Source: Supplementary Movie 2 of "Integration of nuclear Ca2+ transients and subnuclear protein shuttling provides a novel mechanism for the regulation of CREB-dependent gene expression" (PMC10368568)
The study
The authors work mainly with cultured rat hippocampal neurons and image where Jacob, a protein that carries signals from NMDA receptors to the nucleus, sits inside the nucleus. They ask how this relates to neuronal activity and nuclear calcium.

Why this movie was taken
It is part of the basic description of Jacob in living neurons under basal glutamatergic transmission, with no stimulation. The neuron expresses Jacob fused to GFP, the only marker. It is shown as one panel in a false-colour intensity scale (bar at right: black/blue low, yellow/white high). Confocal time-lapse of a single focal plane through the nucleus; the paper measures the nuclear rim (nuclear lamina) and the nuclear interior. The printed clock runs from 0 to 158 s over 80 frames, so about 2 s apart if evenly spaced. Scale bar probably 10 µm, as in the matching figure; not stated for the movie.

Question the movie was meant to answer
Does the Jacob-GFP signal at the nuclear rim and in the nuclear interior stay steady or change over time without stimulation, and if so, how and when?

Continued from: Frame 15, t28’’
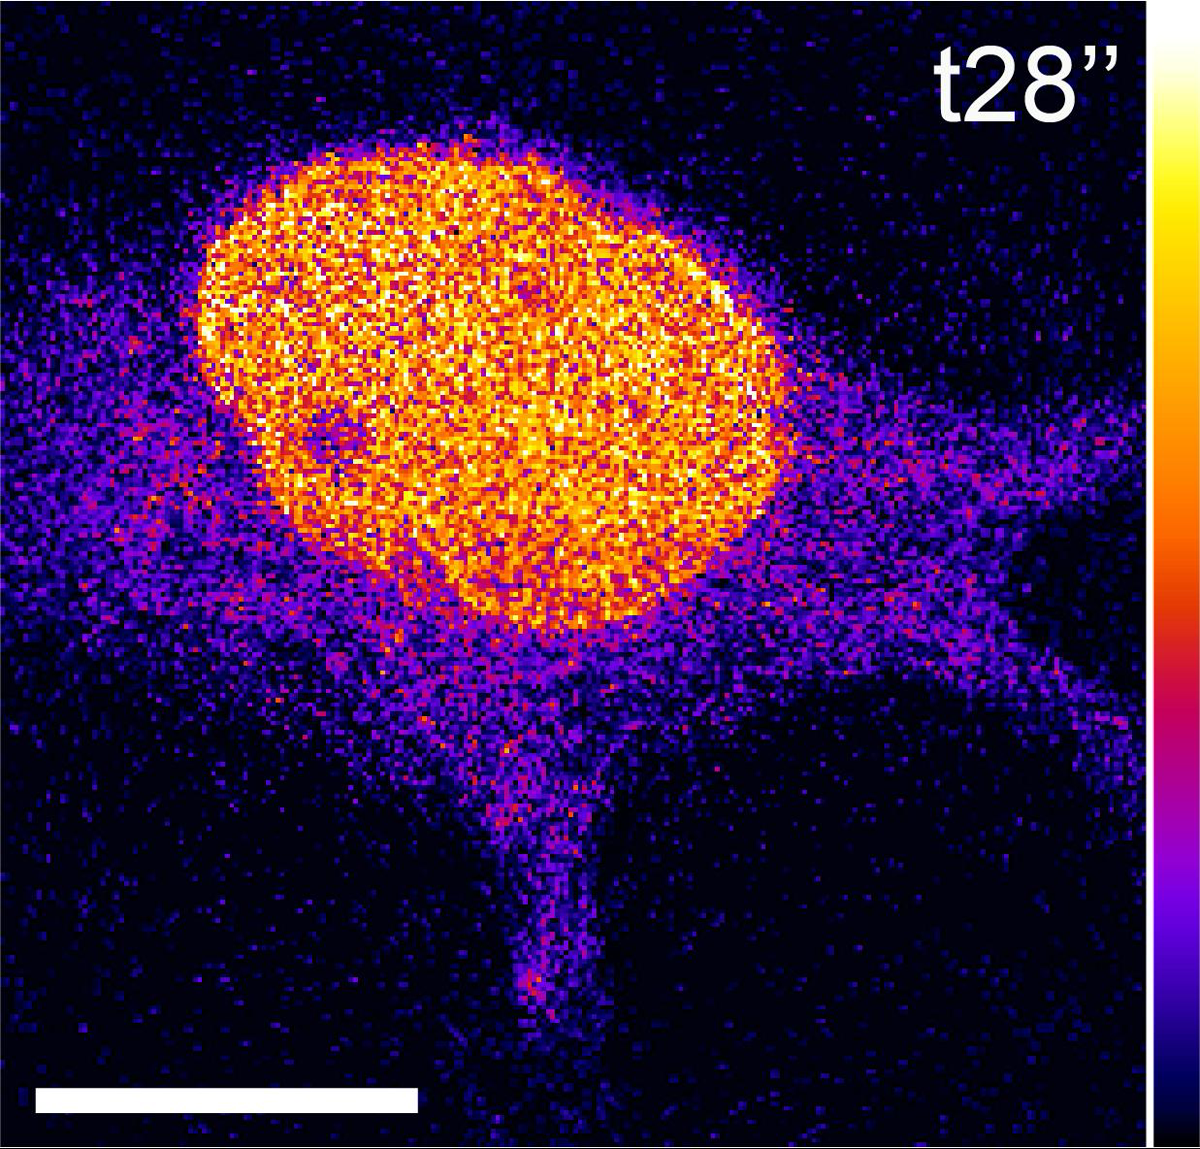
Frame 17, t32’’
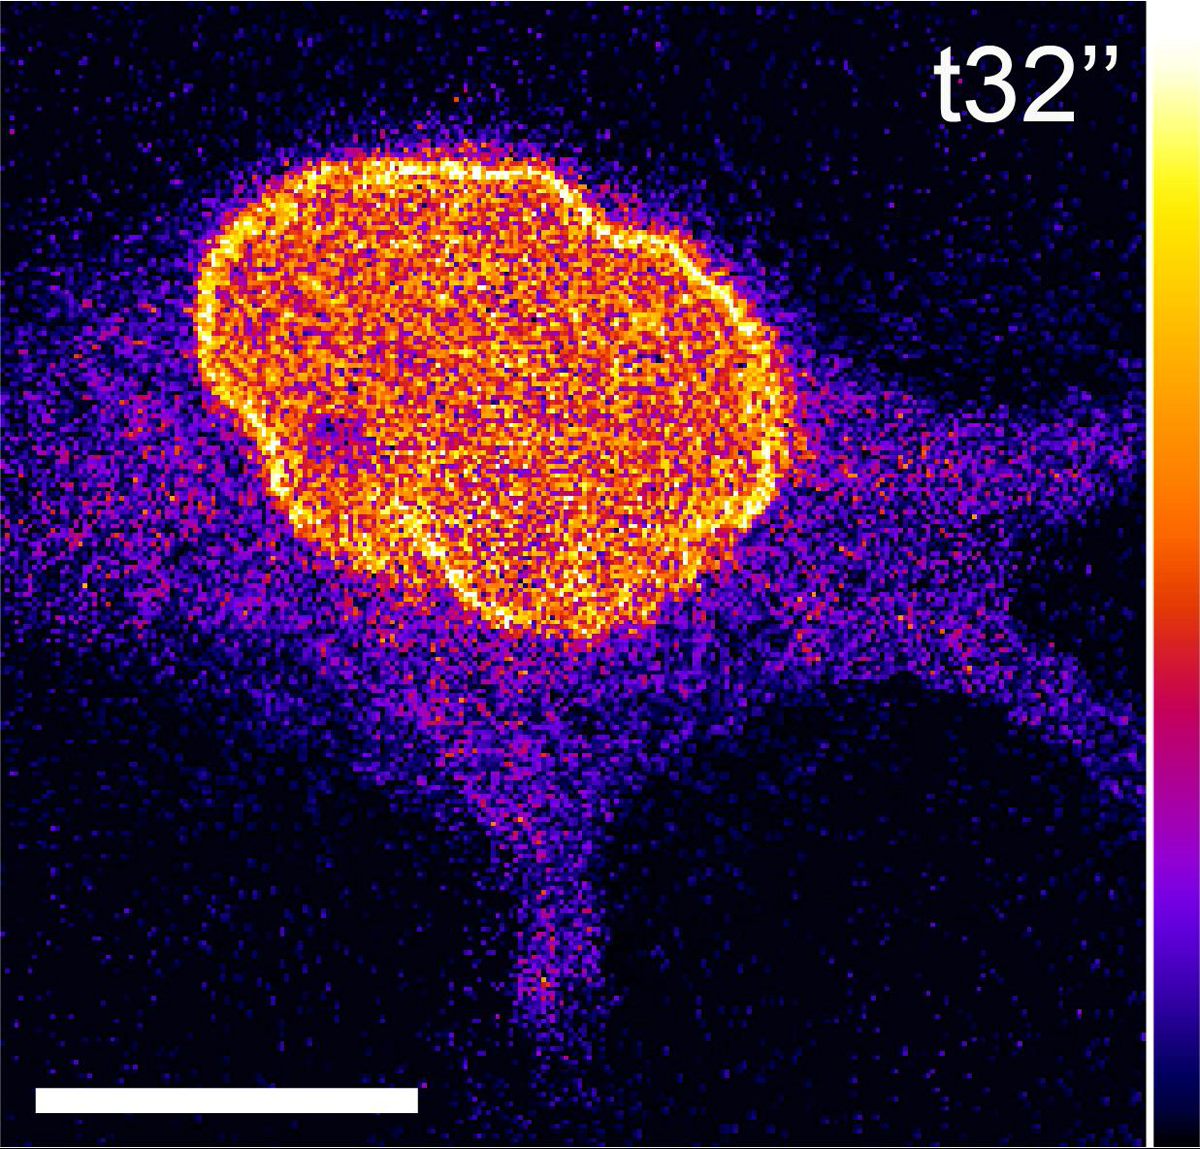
Jacob rebinds the lamina for the third time, so even two releases only 8 s apart do not exhaust the lamina's capacity to hold it. At 30 s Jacob already lines much of the envelope, including the fold and the indentation along the upper nucleus, but the rim is thin and patchy and the nucleoplasm only partly dimmed. By 32 s the rim is thicker and nearly continuous as the nucleoplasm loses more Jacob, while the somatic and dendritic pools stay about level.

Most of this return takes about 4 s, with the last part still to come, and it closely follows the course of the second, after a release of similar depth. Recovery may therefore follow a fairly stereotyped decay of the releasing signal, but 2 s sampling could hide differences. The lower edge of the nucleus stays blurred, probably because the envelope slants there rather than because binding lags. A calcium trigger still fits, but remains unmeasured here.

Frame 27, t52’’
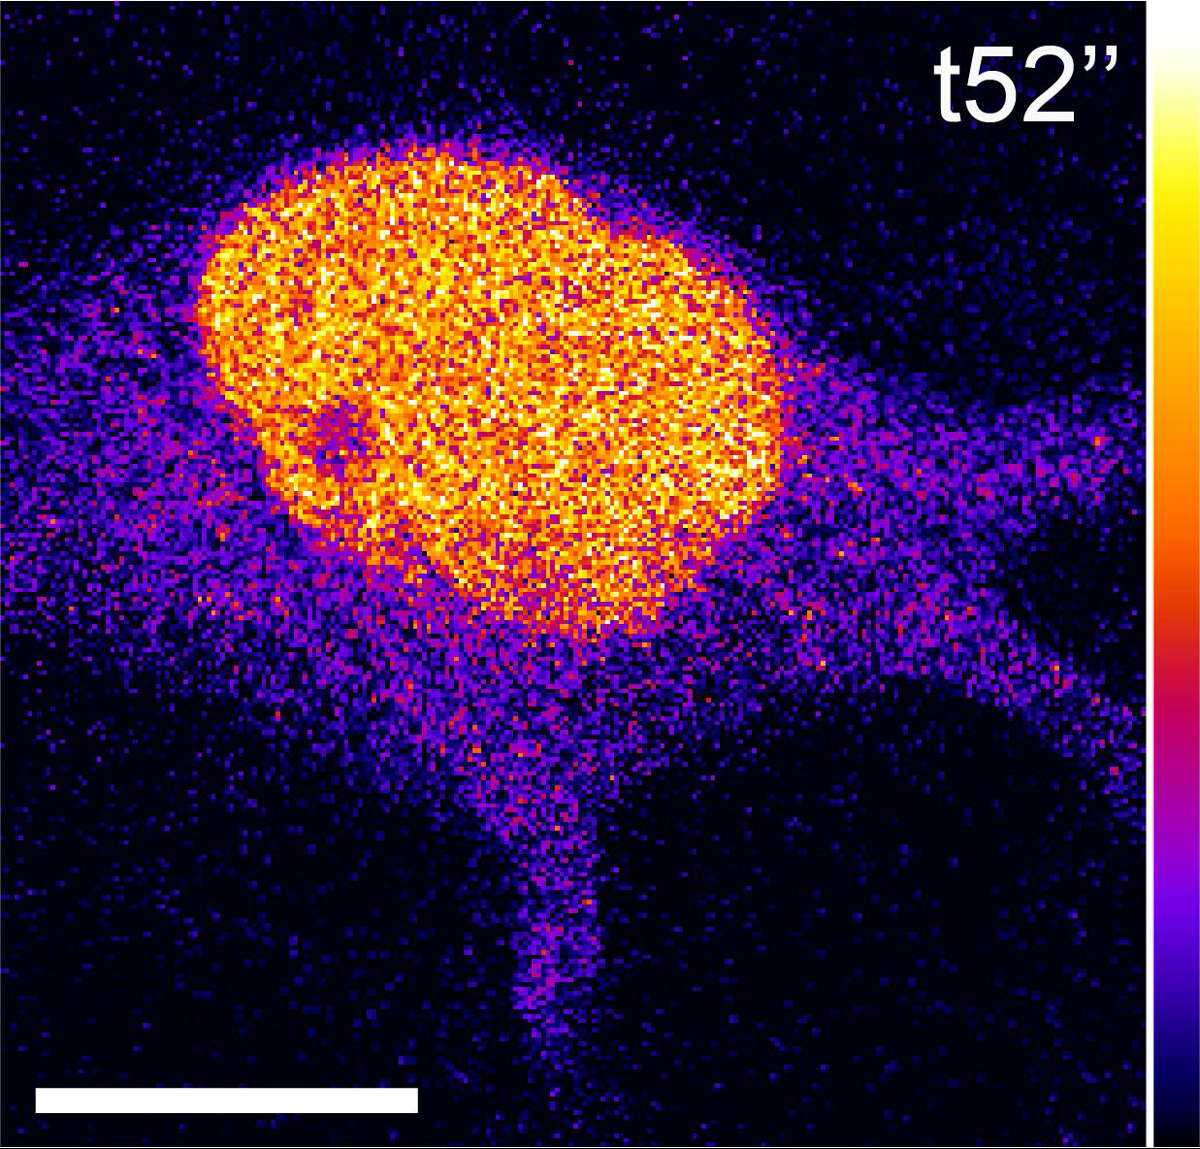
Jacob lets go of the lamina a fourth time, between 50 and 52 s, after its longest bound stretch so far. The third recovery first ran to completion: by 36 to 38 s the rim was at full strength and the nucleoplasm at its resting level, about 8 s after that release was seen. The two pools then held steady through 50 s, with no gradual leak from the rim, so lamina binding looks like the stable resting state when nothing triggers release.

At 52 s the rim is lost all around the nucleus, with at most a trace along the fold, and Jacob fills the nucleoplasm around the presumed nucleolus. Releases are now spaced about 14, 8 and 24 s apart, which further weakens the idea of a fixed nuclear clock and fits irregular network bursts, probably acting through nuclear calcium, though neither is measured here. The weak somatic pool stays level and the nuclear outline pulls in only slightly, again favouring exchange within the nucleus.

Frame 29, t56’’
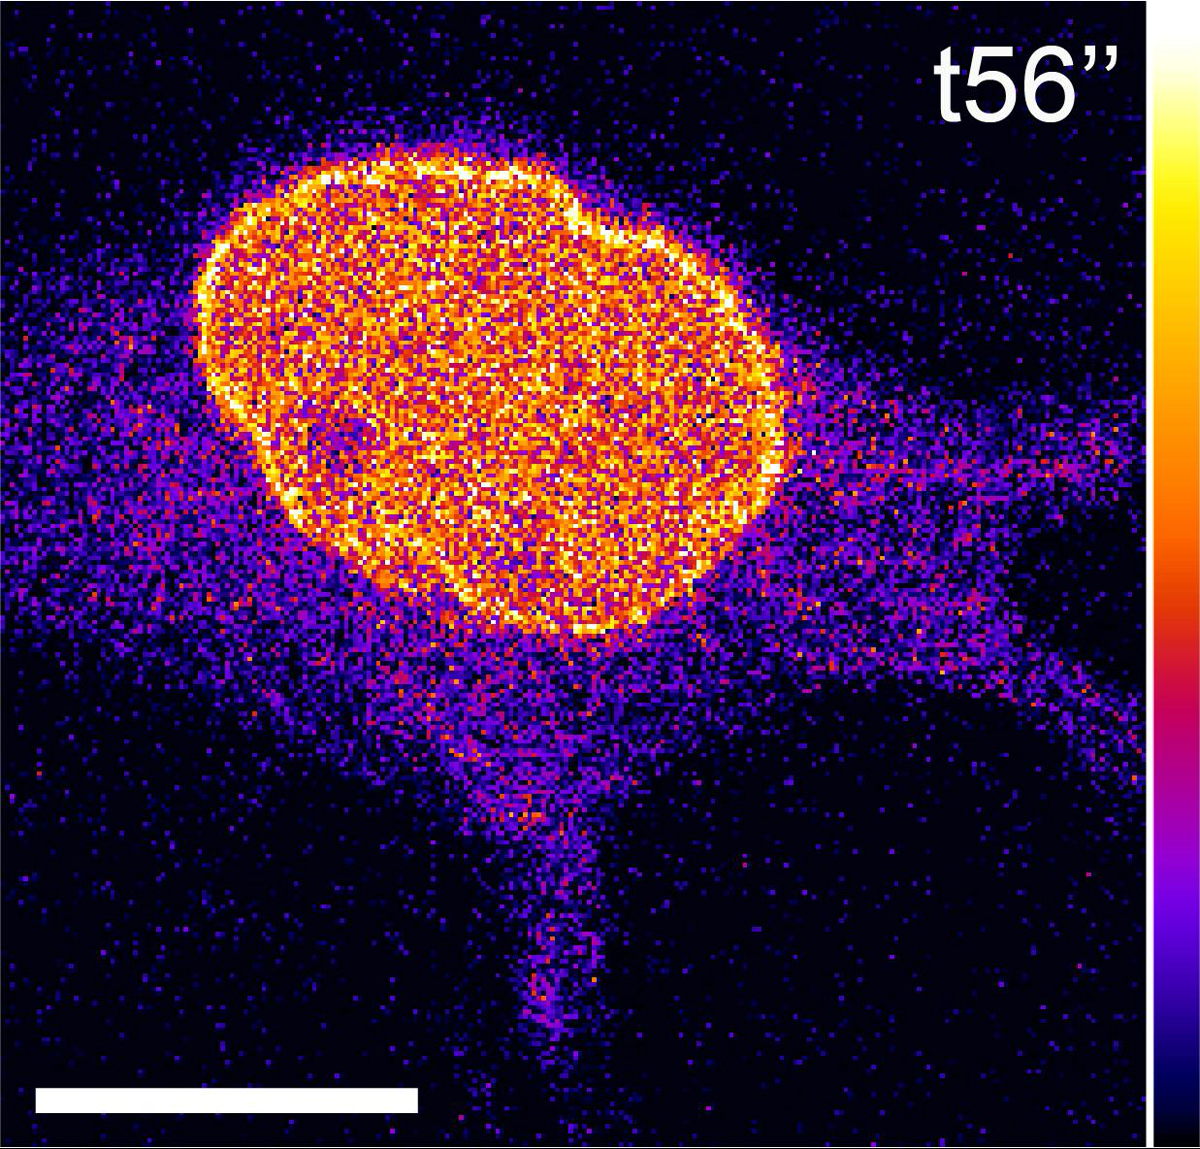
Jacob stays off the lamina longer this time, then rebinds quickly. In the first three cycles the rim was already returning 2 s after it was seen lost. Here Jacob still fills the nucleoplasm at 54 s, with almost no enrichment at the rim, so the releasing signal probably lasted longer, perhaps through a prolonged burst or two close together.

By 56 s Jacob lines nearly the whole envelope, including the upper indentation and most of the lower fold, while the nucleoplasm dims and the presumed nucleolus loses contrast. Much of the rim therefore re-forms within about 2 s, which corrects my earlier view that slow rebinding sets the pace: the trigger's duration may matter more, with binding resuming once it falls below some threshold. A decaying calcium signal would fit but is not measured.

The somatic pool changes little. The nuclear edge shifts slightly at 54 s, so a small focus change may contribute.

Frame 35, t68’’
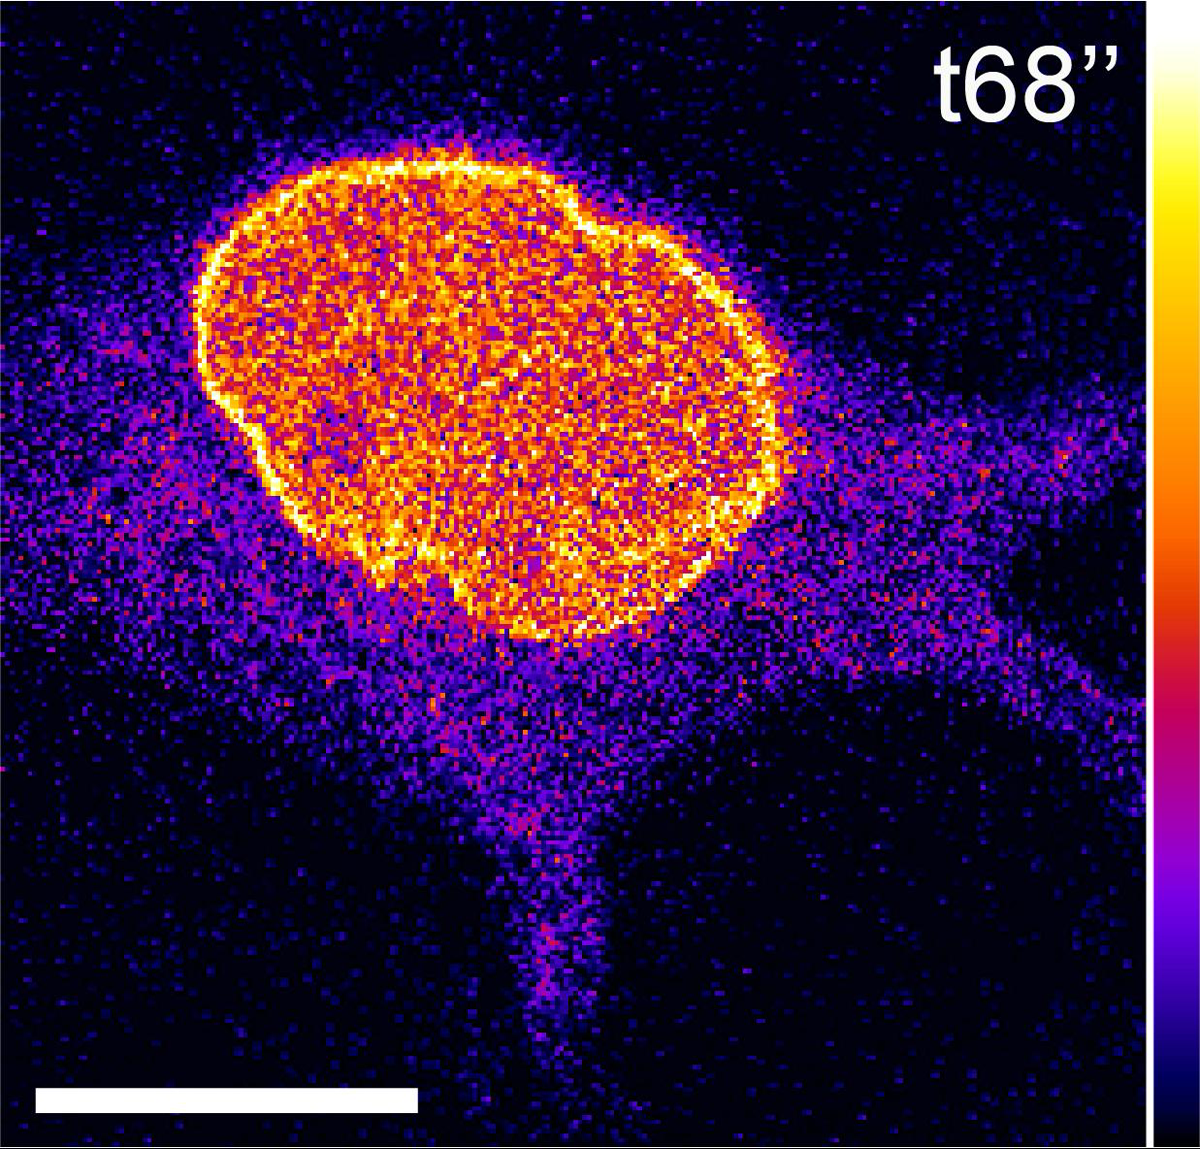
Jacob finishes rebinding after the fourth release, then goes through a fifth cycle. From 56 to 60 s the rim strengthens and the nucleoplasm dims, and both then hold to 62 s, so recovery again has a fast start and a slower tail. By 64 s nearly all rim enrichment is lost, with faint traces along one side, and Jacob surrounds the presumed nucleolus. At 66 s it already lines most of the envelope, and by 68 s the rim and fold are strong while the interior dims further.

This release comes about 12 s after the fourth, adding to the irregular spacing seen so far. It appears briefer than the fourth, supporting the guess that trigger duration, probably of a nuclear calcium rise not measured here, sets time off the lamina.

Bright patches inside the lower nucleus at 60 and 68 s are probably lamina-bound Jacob on slanted envelope, though the sharper notch at 68 s may include a small focus shift. The somatic pool stays roughly level.

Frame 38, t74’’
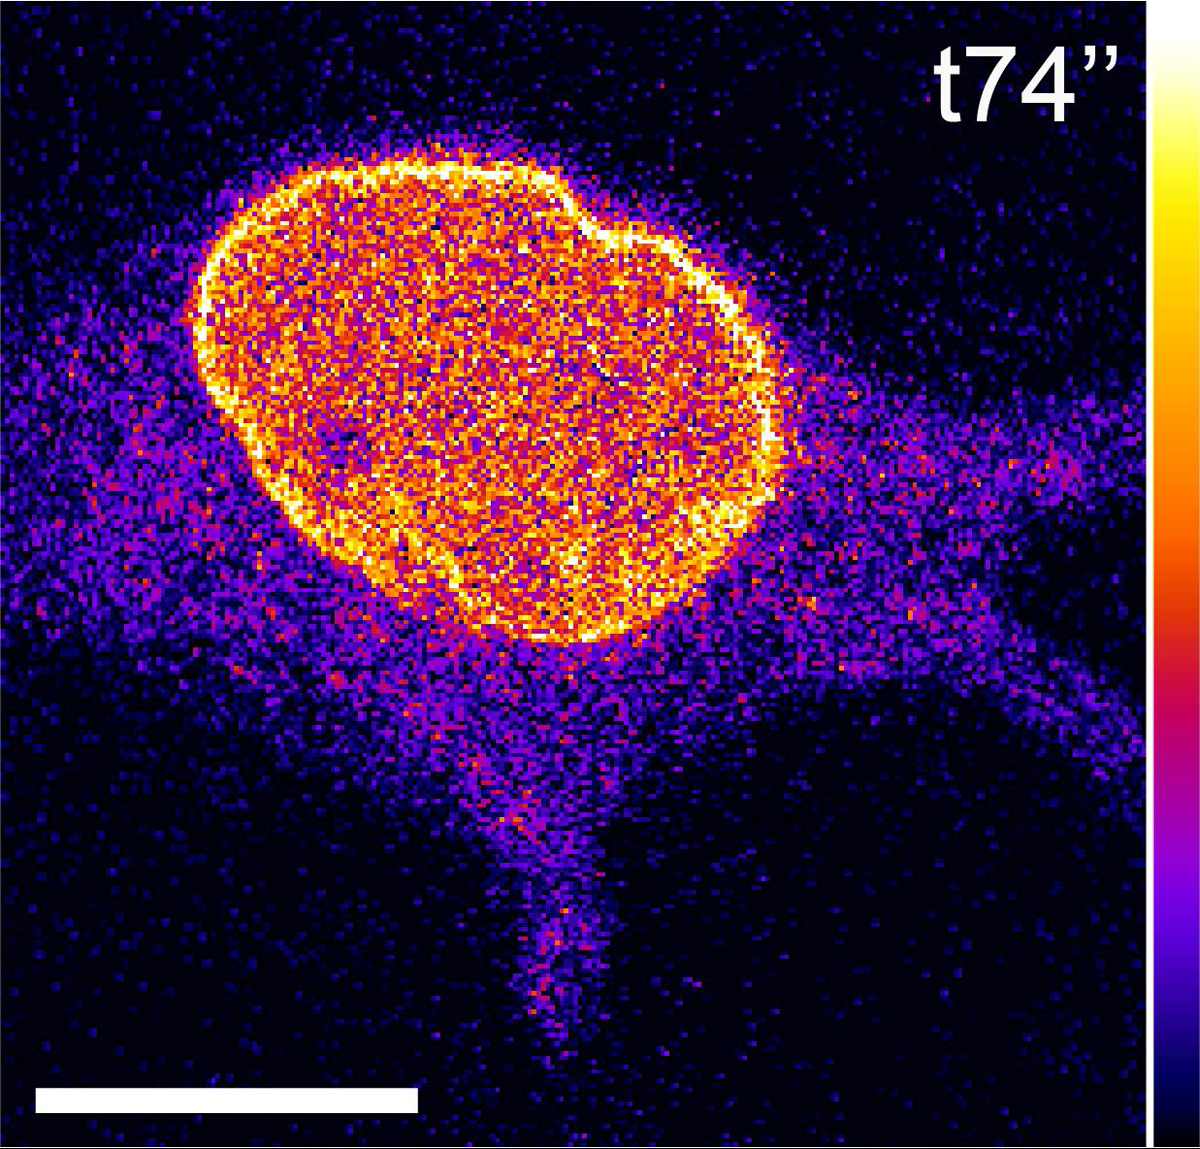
Jacob stays bound to the lamina, and no new release occurs between 68 and 74 s. The rim stays bright and nearly continuous in every frame, and strengthens slightly while the nucleoplasm dims a little and does not fill again. Most of the fifth recovery was therefore done by 68 s, about 4 s after the release was seen, and a slow tail runs on to 74 s. That tail is at least as long as the one after the fourth release, so a release that looked briefer did not end in quicker full rebinding. The early, fast phase may end with the trigger, while the tail follows a slowly fading signal or slow rebinding, but this remains a guess without a calcium signal.

At the lower fold, the sharp notch of 68 s softens by 70 s into a broader band with an inner line, without any change at the rest of the rim. This supports a small focus or envelope shift there rather than local Jacob binding. The presumed nucleolus stays faintly visible, and the somatic pool is level, so neither import nor export is apparent during this quiet phase.

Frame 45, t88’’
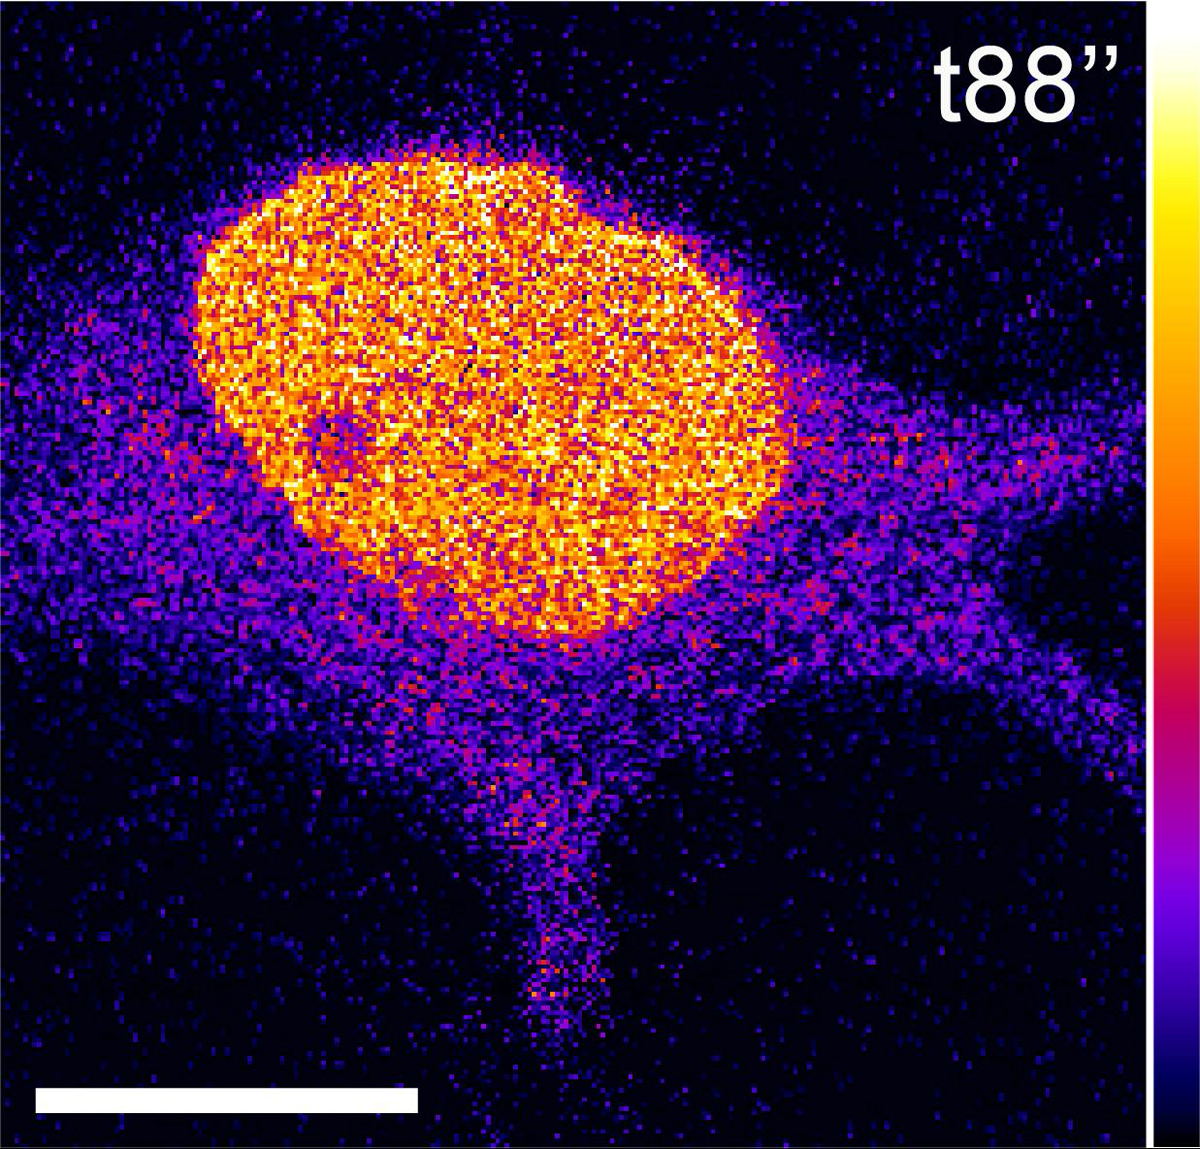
Jacob lets go of the lamina a sixth time, between 86 and 88 s, about 24 s after the fifth release and following one of its longest bound stretches. Up to 86 s the rim stays strong and the nucleoplasm dim, with no gradual loss, which again suggests a discrete trigger acting on a stable bound state. By 88 s nearly all enrichment at the envelope is gone and Jacob fills the nucleoplasm, outlining the presumed nucleolus sharply. After six cycles, neither the release nor the lamina's capacity to rebind shows clear fatigue.

The bright patches and inner line in the lower nucleus vanish together with the rim, which supports reading them as lamina-bound Jacob on folded or slanted envelope rather than separate nucleoplasmic clusters. The somatic and dendritic pools stay roughly level, so exchange within the nucleus remains the best explanation. A spontaneous burst that raises nuclear calcium is still the likely trigger, but neither is measured here.

